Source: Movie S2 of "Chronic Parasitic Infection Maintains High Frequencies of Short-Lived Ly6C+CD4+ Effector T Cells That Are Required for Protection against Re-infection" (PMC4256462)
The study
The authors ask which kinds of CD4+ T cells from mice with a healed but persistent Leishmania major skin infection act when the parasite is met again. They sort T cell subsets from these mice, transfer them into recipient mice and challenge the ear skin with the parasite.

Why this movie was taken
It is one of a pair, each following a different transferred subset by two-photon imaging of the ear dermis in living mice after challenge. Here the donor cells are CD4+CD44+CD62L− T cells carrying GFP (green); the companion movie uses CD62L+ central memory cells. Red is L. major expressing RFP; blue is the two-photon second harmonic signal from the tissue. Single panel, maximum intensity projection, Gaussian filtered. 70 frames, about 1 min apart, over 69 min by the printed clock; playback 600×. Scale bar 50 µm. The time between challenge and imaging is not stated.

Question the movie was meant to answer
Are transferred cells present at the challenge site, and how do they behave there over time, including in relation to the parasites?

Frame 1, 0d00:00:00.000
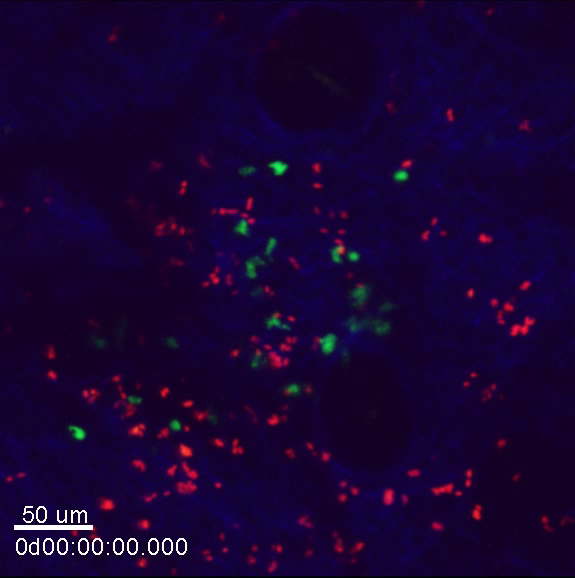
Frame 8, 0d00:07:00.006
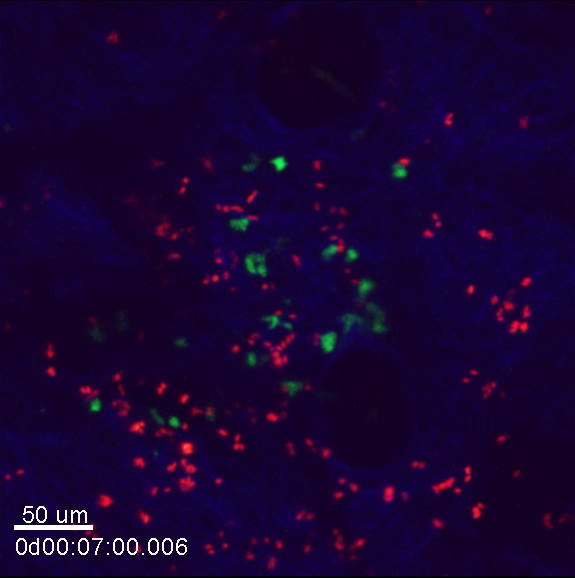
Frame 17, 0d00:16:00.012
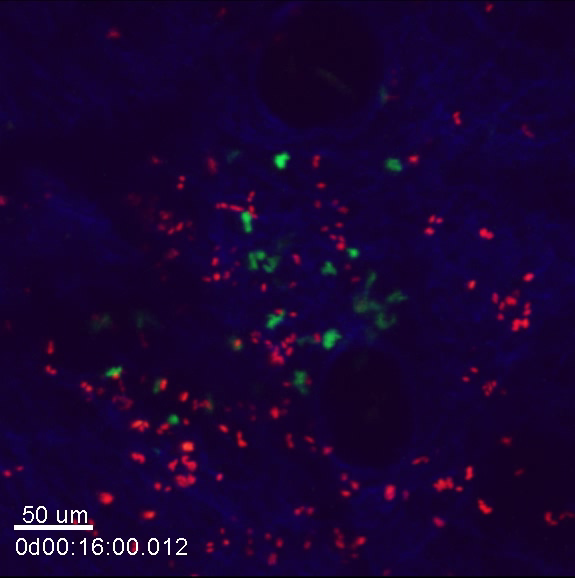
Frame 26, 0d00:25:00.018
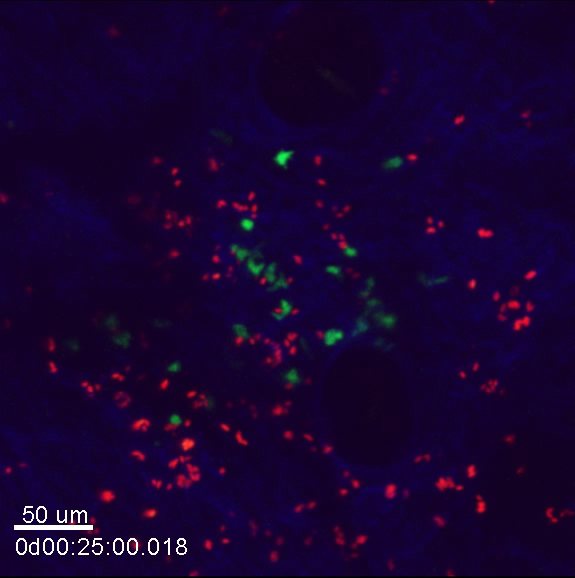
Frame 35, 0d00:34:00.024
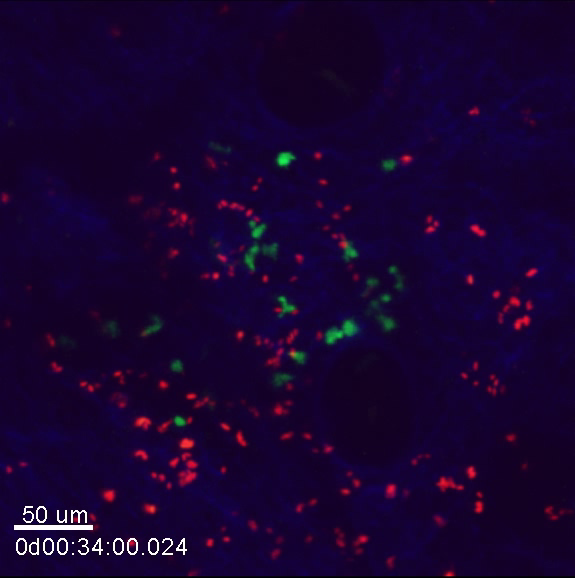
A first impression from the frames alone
The 'arrested' round T cell creeps steadily toward the brightest nearby parasite body. The notes call this cell nearly stationary. Its centre-to-centre gap to the brightest parasite body narrows from roughly 17 µm in frame 1 to about 15 µm in frame 36, 11-12 µm in frames 44-48 and about 9 µm by frames 52-70. Neighbouring parasites, including the bright one, share a small common drift of a few µm. Relative to them the T cell moves about 7 µm, and the bright parasite hardly moves. The cell stays compact, without the stretched outline of crawling cells. Such slow creep could be a T cell sliding around or being pulled across an unlabelled infected phagocyte, or a host cell contracting around both. It suggests arrest here is a slow change of contact site. Distances are estimates from the projected frames.

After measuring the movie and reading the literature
A slow T cell changes its parasite neighbours
In one mouse skin movie, one round, nearly parked T cell drifts about 11 µm in about 40 minutes and ends close to a bright parasite body, but it nears other parasites on that side by the same amount, so whether it was heading for, touching or sharing a host cell with the bright one cannot be told.

What cannot be tested comes first: this is one cell in one maximum projection, with no depth, host-cell label or signalling reporter. Contact, a shared phagocyte and antigen recognition are all untested.

What is seen: a round GFP+ T cell in the lower-left infected patch ends much closer to the brightest parasite body than it began, 17-19 µm falling to about 9 µm between centres. The T cell does the moving: against 15 surrounding red bodies it travels 11.0 µm, the bright body 2.1 µm. This exceeds the first reader's 7 µm, and tissue drift does not explain it. It is not steady: the gap widens slightly to about frame 24, falls at 0.26 µm/min until frame 62, then stays flat, with a reopening to 11.8 µm at frames 54-55. The cell stays compact but is often egg-shaped while moving. The estimated edge gap ends near 3 µm.

What it means is open. Against a special target, the 3 listed bodies beyond the bright one come nearer by the same 9-11 µm, and 75% of possible directions would bring the cell at least 8 µm closer to some neighbour. In favour of one, the path is straighter than random turning (p about 0.01), it points within 16° of the bright body, and only 10% of directions would close that particular gap by 8 µm. Both the window and the body were chosen after the fact, so this is a hint.

A small red body lies within 10.3 µm in all 70 frames and its bearing turns by about 150°. That looks like sliding round a shared site, but 75% of random points here have a red body that near, and 5 of 8 close red pairs also stay together.

Slow displacement is ordinary: another parked cell in this movie moved 4.1 µm, the clear T cell in Movie S1 7.1-7.7 µm, without nearing its brightest close neighbour (0 of 1).

The paper mentions only 'dynamic patrolling behavior'. Figures 4, 7 and 8 and Supplements S2, S4 and S5 hold flow cytometry, counts and burdens. A review reports slowing, confinement and stable contacts by a subset of specific CD4+ cells in infected skin; in vitro work shows durable interaction with motion, which in vivo imaging cannot resolve.

My reading: confined slow crawling, about 60%; sliding over a host cell, about 20%; attraction, about 10%. The safe correction is that this 'stationary' cell is slow, not fixed.

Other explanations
1. Sliding over one unlabelled infected host cell (kinapse-like), or over two. About 20%. For: directed approach then a stop; the small body stays alongside in 70 of 70 frames while its bearing turns about 150°. Against: 75% of random points in this patch lie within 10.3 µm of some red body, and 5 of 8 close red-red pairs also stay within 10.5 µm for the whole movie, so lasting proximity is weak evidence; the small body shifts left while the bright one stays with the tissue. Untestable here. 
2. Attraction toward the bright body or its host cell. About 10%. For: heading and straightness. Against: post hoc choice; it passes the small body at 27° off; other bodies on that side approach equally. 
3. Tissue deformation or host-cell contraction pulling both together. About 5%. Against: bright body moves only 0.5 µm relative to neighbours in frames 22-62. For: 3% of 61 red-red pairs also close by 8 µm or more, and one reference body reaches MSD 38 µm². 
4. Projection artefact as sole cause. About 5%. Lateral motion is real, but depth is hidden; overlap with the small body down to 2.3 µm centre gap suggests stacking.

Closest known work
Nearest: PMC8172142 (opened), a review of two-photon work in L. major-infected skin: specific CD4+ T cells slow down, show confined motility, and only a subset forms stable contacts with infected cells. Same: a slow, confined CD4+ cell at the parasite site. Left as new: only a per-cell description of a compact cell changing parasite neighbours. Its primary study (ref. 126) was not opened and may show this. 
PMC5775504 (opened in passages): T cells in vitro can stay durably on a stimulatory spot while moving, and in vivo imaging cannot tell confined kinapse from synapse. Same idea as the first reader's; differs in system. 
PMC2837408 (opened in passages): CD8+ T cells make multiple contacts with L. donovani-infected Kupffer cells, longer with cognate antigen; different T cell, parasite and organ. 
PMC8483310 (opened in passages): Th1 cells in L. major-challenged ear imaged and counted; no single-cell creep in the passages read. 
PMC6743022 (search opening only): synapse- and kinapse-like contacts in lymph nodes.

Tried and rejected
Whole-tissue drift as cause: rejected. Brightness change shifting the centroid: mean green 99 to 124, back to 109, too little for 11 µm. Red saturation: 1-2% of pixels at 250 or above. Mix-up with the second GFP cell: only frames 9-11. Repeated frames: none indicated. Steady creep from frame 1: rejected. 
Corrected: the 'top' parked cell in S2, first given as 7 µm from 3 references, moves 4.1 µm with 5-8 references, so it is a weaker parallel. 
Withdrawn: 'selective approach rejected'. A check shows other bodies approach equally, but a check shows a directed heading close to the bright body; selectivity is unproven, not excluded. Withdrawn: lasting nearness of the small body as special.

